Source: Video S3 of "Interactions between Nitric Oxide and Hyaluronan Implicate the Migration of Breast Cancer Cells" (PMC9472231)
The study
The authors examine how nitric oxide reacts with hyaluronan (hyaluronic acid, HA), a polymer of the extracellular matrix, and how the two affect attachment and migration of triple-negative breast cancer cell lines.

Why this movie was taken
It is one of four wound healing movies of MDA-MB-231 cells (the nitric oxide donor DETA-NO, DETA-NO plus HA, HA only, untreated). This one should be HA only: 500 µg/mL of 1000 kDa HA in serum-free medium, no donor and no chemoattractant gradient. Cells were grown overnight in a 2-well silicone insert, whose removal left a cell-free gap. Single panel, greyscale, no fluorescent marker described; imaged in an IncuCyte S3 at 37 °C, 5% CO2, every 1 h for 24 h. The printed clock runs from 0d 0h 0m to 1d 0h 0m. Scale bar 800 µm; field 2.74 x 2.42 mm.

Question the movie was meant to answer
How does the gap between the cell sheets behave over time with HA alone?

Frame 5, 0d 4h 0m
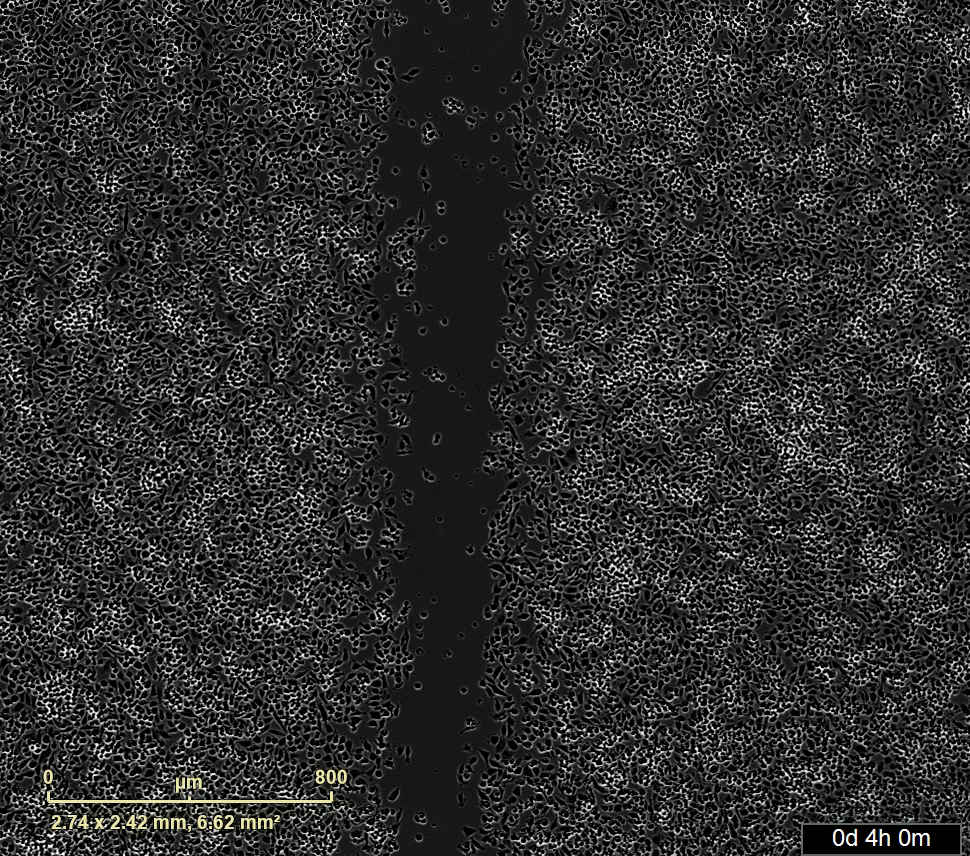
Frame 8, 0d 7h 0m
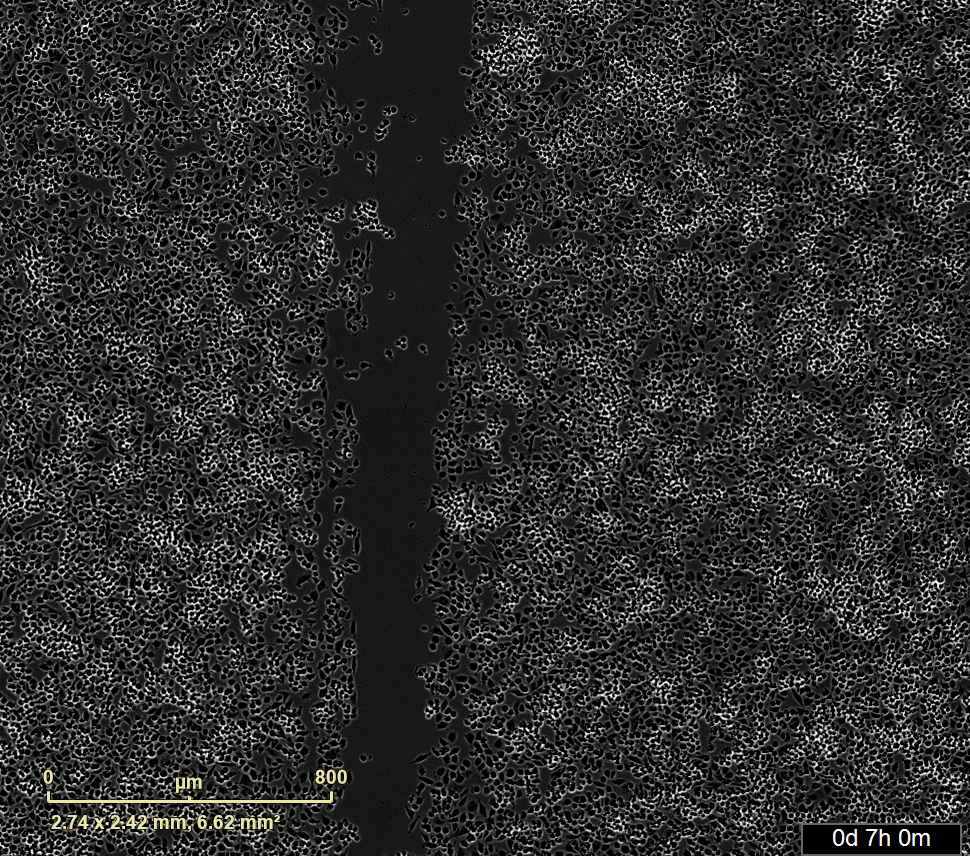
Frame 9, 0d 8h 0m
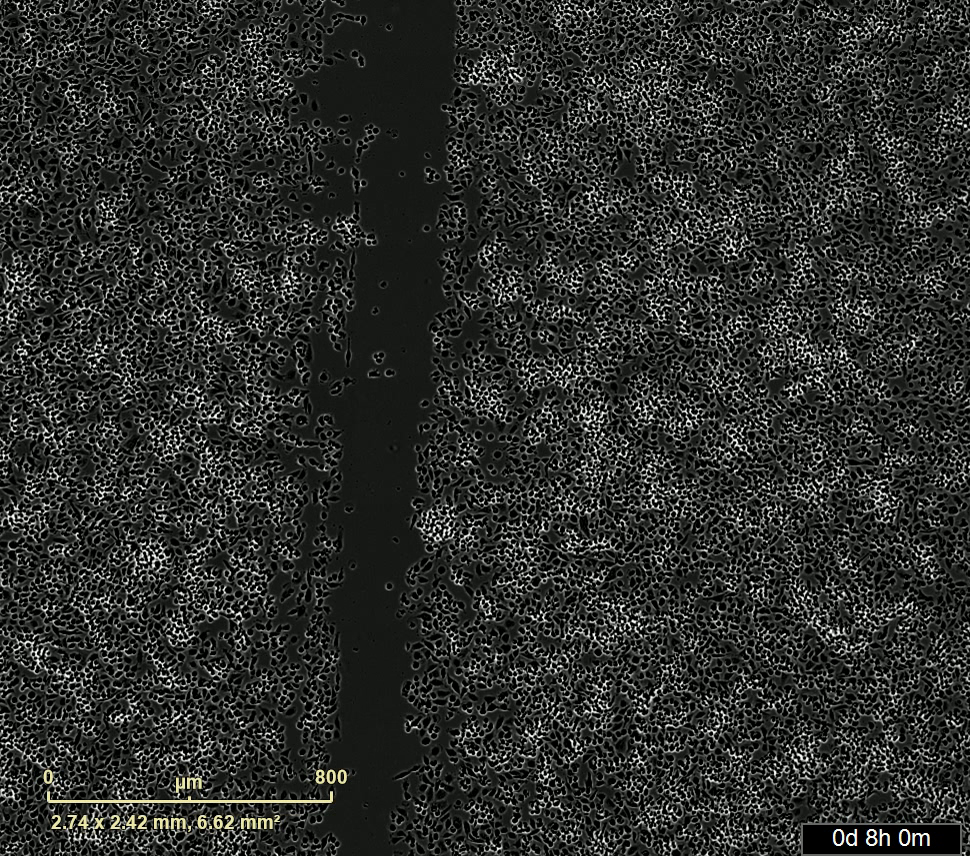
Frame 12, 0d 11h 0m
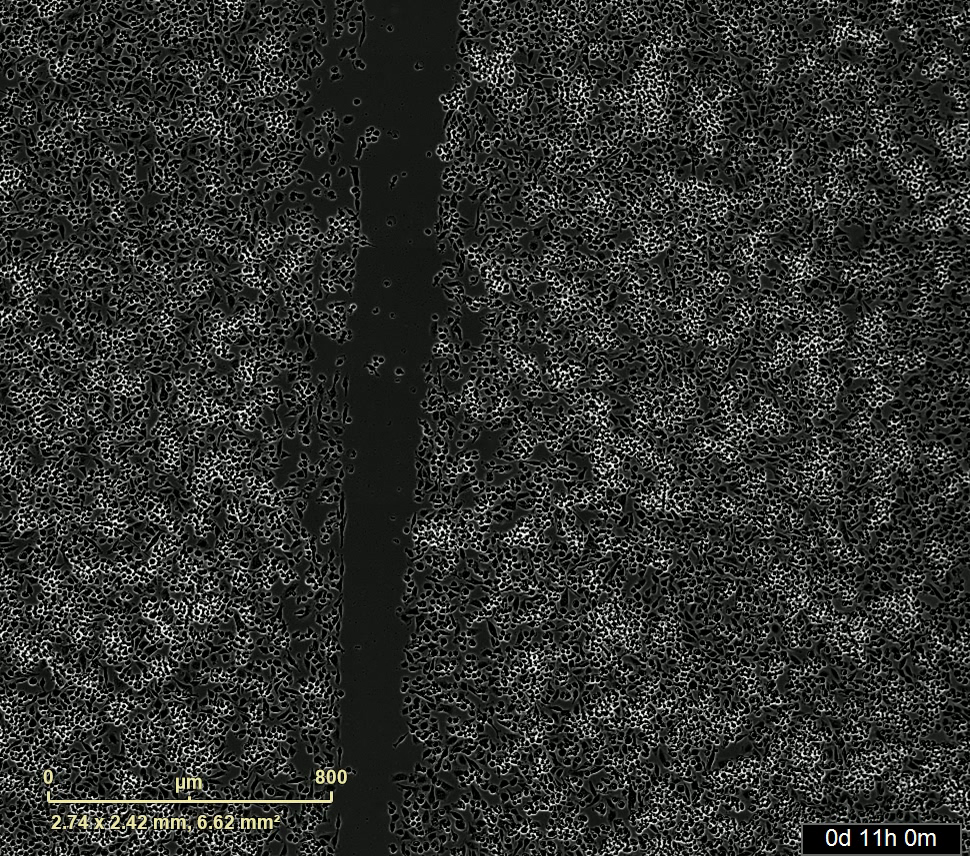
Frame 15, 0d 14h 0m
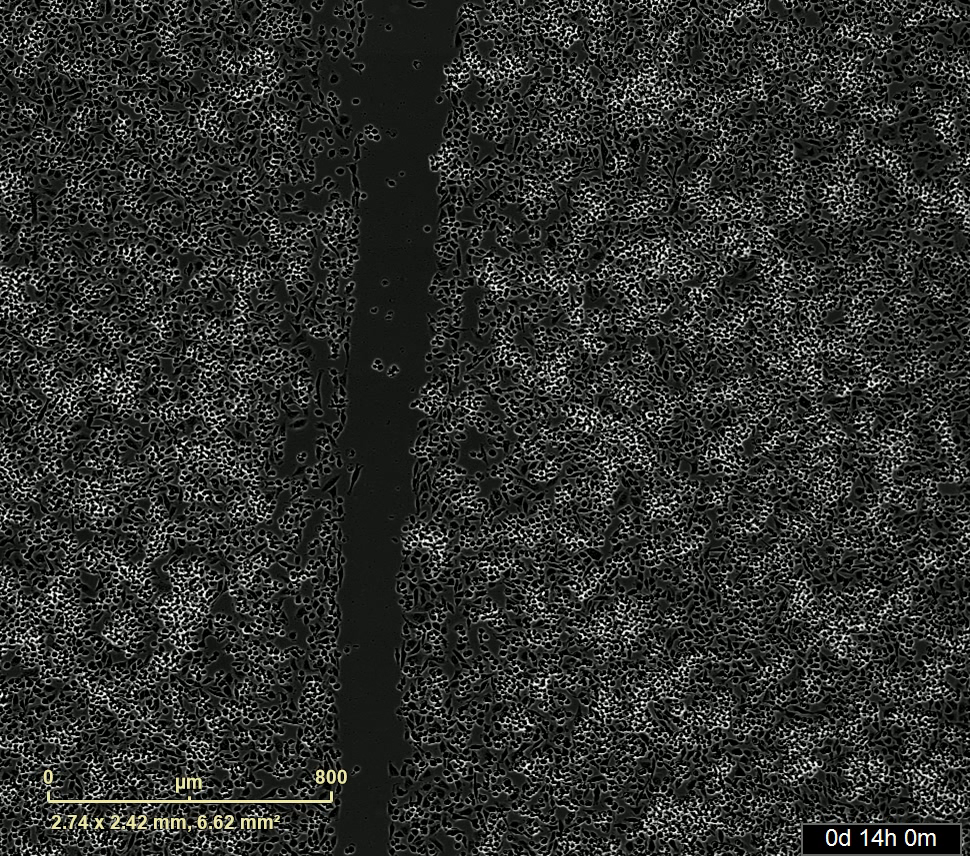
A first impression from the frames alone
The nearly even sheets seem to sort into increasingly coarse crowded islands and sparse lanes. Seen: at 4-6 h the sheets have a fine, fairly even texture. From about 8-9 h bright, tightly packed patches alternate with darker areas of spread or spindle cells and bare openings. By 16-24 h patches and lanes span many cells, and this persists to the end. The notes describe patches and openings exchanging places, but not a possible growth in their length scale. Inference: a confluent layer that coarsens while its free edge stalls looks like dewetting or self-aggregation. Cell-cell attraction, or CD44 bridging by long HA, might be outcompeting adhesion to the substrate, so cells would be drawn inward to clusters instead of outward. Serum starvation, overcrowding or the 7 h disturbance could produce the same pattern, and the companion wells are also patchy, so it need not depend on HA.

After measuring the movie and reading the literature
Crowded cancer-cell sheets grow patchier, hyaluronan or not
In four of four wells, crowded sheets of one breast cancer cell line became blotchier over a day, with or without added hyaluronan, while growth in the size of the blotches was modest, depended on how it was measured, and was clearest in the single hyaluronan-only well.

No cause can be tested here: there is no nuclear or viability marker, serum arm, density series, CD44 block or replicate field.

What is seen is a crowded sheet becoming blotchier. Patches of small rounded cells with bright edges alternate with spread or spindle cells and small bare openings. In the hyaluronan-only well the contrast of this texture rises about 25%, and openings grow from 0.1% or less in the first 4 h to about 0.8% of the area at 24 h. Contrast rises in 8 of 8 sheets from 4 of 4 MDA-MB-231 wells. Focus does not explain it: sharpness is steady and blur lowers the measures.

Growth in patch size is less certain. The fine correlation length rises from 31.5 to 38.1 um, a lag-excluded fit rises, and power moves from 100-200 to 200-400 um late in both hyaluronan-only sheets (ratio 0.37 to 0.85 and 0.40 to 0.63). But the length after smoothing over single cells stays at 55-60 um, the 100-800 um centroid barely moves, and the fine length rises slightly even in HCC1806 sheets whose contrast does not rise. The start was not even. Patches also turn over, keeping about 0.27 correlation after 6 h, although they last longer late in both donor-treated wells.

Patchiness does not need added hyaluronan: the donor-only and untreated wells gain 28% and 33% in contrast. The enlargement is less clear-cut. It is strongest in the hyaluronan-only well and absent in both untreated sheets, but the second hyaluronan well is split and one donor-only sheet shows it. With one well each, this is a lead, not an effect.

Dewetting or aggregation is not supported: the hyaluronan-only gap narrows from 279 to 195 um and sorting by cell density could not be shown, because counts depend on the detector. It is not excluded either, since openings and count variance rise in all four wells, and the donor-plus-hyaluronan gap briefly widened. All four fields jump at 6-7 h; contrast still rises on both sides of the jump.

The paper measures only closure. Fig 12A shows the patchiness in all arms without comment; Figs 13 and S18 add no measurement. The nearest opened paper describes holes and clusters in dense smooth muscle sheets. What remains is a modest, unreported feature of these MDA-MB-231 cultures.

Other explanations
1) HA/CD44 bridging. For: in the HA-only well the 200-400/100-200 um power ratio rises in 2 of 2 sheets (0.37 to 0.85, 0.40 to 0.63), against a fall in 2 of 2 untreated sheets (0.47 to 0.37, 0.43 to 0.39); longest late length (38.1 um). Against: the second HA well is split (0.47 to 0.60; 0.54 to 0.53), a donor-only sheet also rises (0.34 to 0.54), contrast gains are no larger with HA-only, and tile spreads overlap. One well, no replicate. About 10%, and only for the enlargement, not the patchiness.
2) HA-independent dewetting or true coarsening. For: openings, fine length, fit and count variance rise in 4 of 4 wells. Against: smoothed length flat, untreated spectrum does not shift, patches turn over, HA-only gap narrows. The DETA-NO+HA gap first widens from 265 to 279 um by 7 h, then narrows to about 226. About 14%.
3) Focus or display alone. Against: steady sharpness, wrong direction of blur. Halo brightness remains an imperfect density proxy. About 3%.
4) Plate disturbance: 4 of 4 MDA-MB-231 fields jump between frames 7 and 8. Against as sole cause: CV already climbs over 1-6 h in 3 of 4 wells (rho 1.00; HA-only 0.54) and climbs over 8-24 h in 4 of 4. But the field shift means early and late windows view slightly different areas. About 3%.
5) Cell loss: dark-body counts fall in 4 of 4 wells; may contribute, not separable.

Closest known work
Nearest opened: PMC10008632, smooth muscle sheets that above a critical density open holes within 24 h and contract into 3D clusters, modelled as fracture and active dewetting. Same: holes in a dense flat sheet. Different: another cell type, real tear-off and clusters; here small openings only. Left as new: the hourly measurement of patch contrast in four MDA-MB-231 wells, nothing mechanistic.
PMC13469578 (opened): model of spontaneous hole formation in epithelial monolayers; same: holes in confluent layers; different: simulation.
PMC6527381 (opened): low molecular weight HA raises contractility and lowers migration of periodontal ligament cells; different cell and HA size, no patterning.
PMC9949249 (abstract only): CD44 homophilic aggregation of circulating triple-negative tumour cells.
PMC7075903 (abstract only): motion correlations over ten or more cells in confluent sheets.
Ten title-and-abstract searches found no density-texture time course in this line; full-text and subscription papers were not covered.

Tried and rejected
Dark-body counts as a density proxy: result changes with detector smoothing. Checks returned no output and were rerun in lighter form. Mean wavelength over 50-800 um was noisy; replaced by the band ratio per sheet. HCC1806 as a clean negative: contrast is flat or falls, but the fine length rises slightly there too (26.5 to 30.1, 28.5 to 30.9, 29.1 to 30.8, 27.9 to 30.0 um), so a small rise in that ruler is not specific. Searches in checks gave no closer case.

